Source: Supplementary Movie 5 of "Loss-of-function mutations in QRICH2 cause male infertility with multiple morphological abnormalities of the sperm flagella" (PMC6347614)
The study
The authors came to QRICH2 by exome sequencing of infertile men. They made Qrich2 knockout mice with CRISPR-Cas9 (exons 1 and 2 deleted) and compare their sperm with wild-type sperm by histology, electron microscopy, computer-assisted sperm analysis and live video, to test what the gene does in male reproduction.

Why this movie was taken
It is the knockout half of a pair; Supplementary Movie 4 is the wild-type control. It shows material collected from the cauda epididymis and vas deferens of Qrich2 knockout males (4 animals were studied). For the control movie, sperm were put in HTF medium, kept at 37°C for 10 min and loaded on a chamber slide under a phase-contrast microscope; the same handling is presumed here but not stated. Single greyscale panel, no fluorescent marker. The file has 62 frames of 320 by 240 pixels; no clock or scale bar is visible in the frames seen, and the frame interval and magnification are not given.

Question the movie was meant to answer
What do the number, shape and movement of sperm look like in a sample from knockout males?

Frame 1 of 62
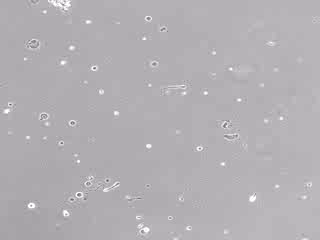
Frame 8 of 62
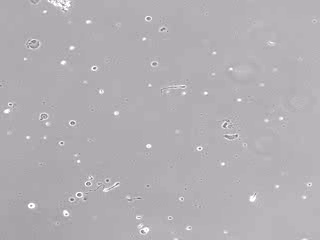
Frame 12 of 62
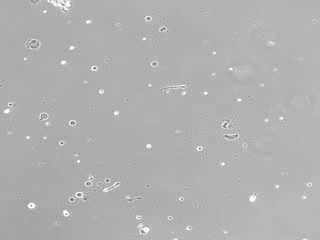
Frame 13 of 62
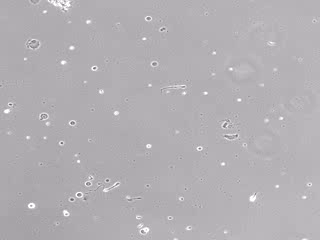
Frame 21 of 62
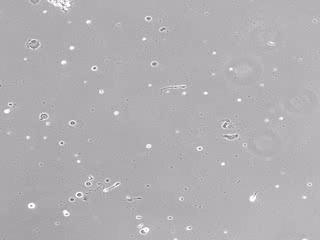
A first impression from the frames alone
No residual flagellar twitch in any candidate sperm, including across compression refreshes. No candidate bends, pivots or wags in the sampled frames, and the rod's kink looks the same from frame 13 to 62. Overall picture quality changes abruptly near frames 13 and 61, as if the image were partly re-encoded, yet the rod has the same place and orientation before and after. Stillness is therefore hard to blame only on compression holding an old image. Many flagellar defects leave some weak or stiff beating, so total absence in all four or five candidates suggests a missing or non-functional axoneme, or dead cells. Few cells and an unknown frame rate limit this.

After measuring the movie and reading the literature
Deformed Qrich2-knockout mouse sperm lie still
None of five sperm-like objects in one knockout movie moves measurably, which the paper's own count (about 6% of knockout sperm motile) already predicts, and the movie cannot tell a failed tail from a dead cell.

What cannot be settled comes first. No viability stain, ATP reactivation or second knockout movie is available, so cause is untested. One control also proved weaker than hoped: in wild-type movie 4, even a seemingly still cell and a bright dot lose their resemblance to an earlier frame, so its low patch correlations (3 of 113 above 0.9, against 49 of 56 in the knockout) mix swimming with compression damage or drift.

What is seen: 0 of 5 sperm-like objects moves in one knockout movie. The five are the reader's four plus a thin filament it missed. Displacement over frames 13-62 is 0.010-0.020 px for whole objects, like inert round cells, and 0.013-0.038 px for the far ends. The clip is not frozen: it is refreshed every 12 frames, and 10 of 83 tracked spots shift by more than 0.2 px, mostly as common drift. Artificial bends of 0.5 px survived re-encoding and were recovered in four of the five objects. In the stub cell they were not; there only movement of about 1 px or more can be excluded. A beat in a thin unresolved tail could be missed everywhere. Comparison movies show change: 119 of 208 objects in wild-type movie 7 and 64 of 234 in heterozygote movie 6 fall below 0.5 correlation, debris included, while 85 of 234 in movie 6 stay above 0.9.

What it means: the paper reports 5.85% motile knockout sperm against 73% in wild type, and beat-cross frequency of 0.75 against 7.57 Hz. At that rate five still sperm are expected about three times in four. The field illustrates the published defect and does not show total loss of beating; the paper's count says some knockout sperm move.

Why they are still is inferred. Knockout sections show disordered, incomplete axonemes rather than none, so 'non-functional' is reasonable and 'missing' too strong. Death is at least as likely: in QRICH2-frameshift bulls fewer than 1% of sperm were motile and only 4-12% were viable. Knockout mouse testes also have less ATP. I found no viability value for mouse sperm in the passages read. Identity rests on shape; the rods resemble wild-type head plus midpiece if the magnification matches.

Verdict: stillness confirmed for four objects to about half a pixel and one to about a pixel; the reader's interpretation partly supported; nothing new beyond the source paper. A viability stain with ATP reactivation would separate dead cells from failed motors.

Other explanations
The first two are sub-causes of the best explanation; the movie cannot separate them.

1. Non-functional flagellum in live cells (about 40% as main cause). For: displaced central pair and dense fibres, incomplete doublets, 6+2 axonemes; lower ATP in KO testes. Against a wholly missing axoneme: KO sections still contain disordered microtubules.

2. Dead cells (about 50%). For: QRICH2-frameshift bulls had 0 to <1% motile sperm and 4.2-12% viable sperm; debris in this field and in KO cauda. Against: another species; no mouse viability value in the passages I read; death may be a result of the defect.

3. Compression hiding movement of 0.5 px or more in the rods, filament or extension (about 3%). Against: refreshes, drifting debris, injection test. For the stub cell a movement below 1 px could be hidden.

4. Beating below the limit or in an unresolved thin tail (about 10%). For: 320x240 picture. Against: nothing direct.

5. Some candidates are not sperm (about 20% for at least one, highest for the filament). For: no hooked head resolved. Against: rods resemble WT head plus midpiece in movie 4, if magnification matches, which is not stated.

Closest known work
Nearest: PMC6347614 (source, opened): same mice and movie, strong but incomplete loss of motility. Left as new: nothing beyond the pixel limits and the absence of a mover among 5 objects in this field.

PMC8900305 (opened, passages): bovine QRICH2 frameshift; 0 to <1% motile, 4.2-12% viable, flagellar defects and debris. Same near-total immotility, different species; adds viability.

PMC11006759 (opened, passages): later Qrich2 KO work; reduced motility, unstable flagellar tubulin, reduced ATP. I found no viability split in those passages.

PMC6398242 (not opened, abstract only): MMAF described as nearly total asthenozoospermia.

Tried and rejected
Phase-correlation tracking failed on a library argument; replaced by gradient registration, which returned 0.38/-0.19 px for a known 0.3/-0.2 shift.

Twitching heads: high-variance spots drift slowly, most up and right, as free particles would.

Frozen clip: rejected, debris moves. Refresh only near frames 13 and 61: wrong, every 12 frames.

Movie 4 patch correlation as a clean positive control: rejected, because a seemingly still cell and a dot also lose correlation.

Stub cell at 0.5 px: the injection test does not support stillness at that level.

Missing axoneme as a general cause: not supported by the paper's sections.

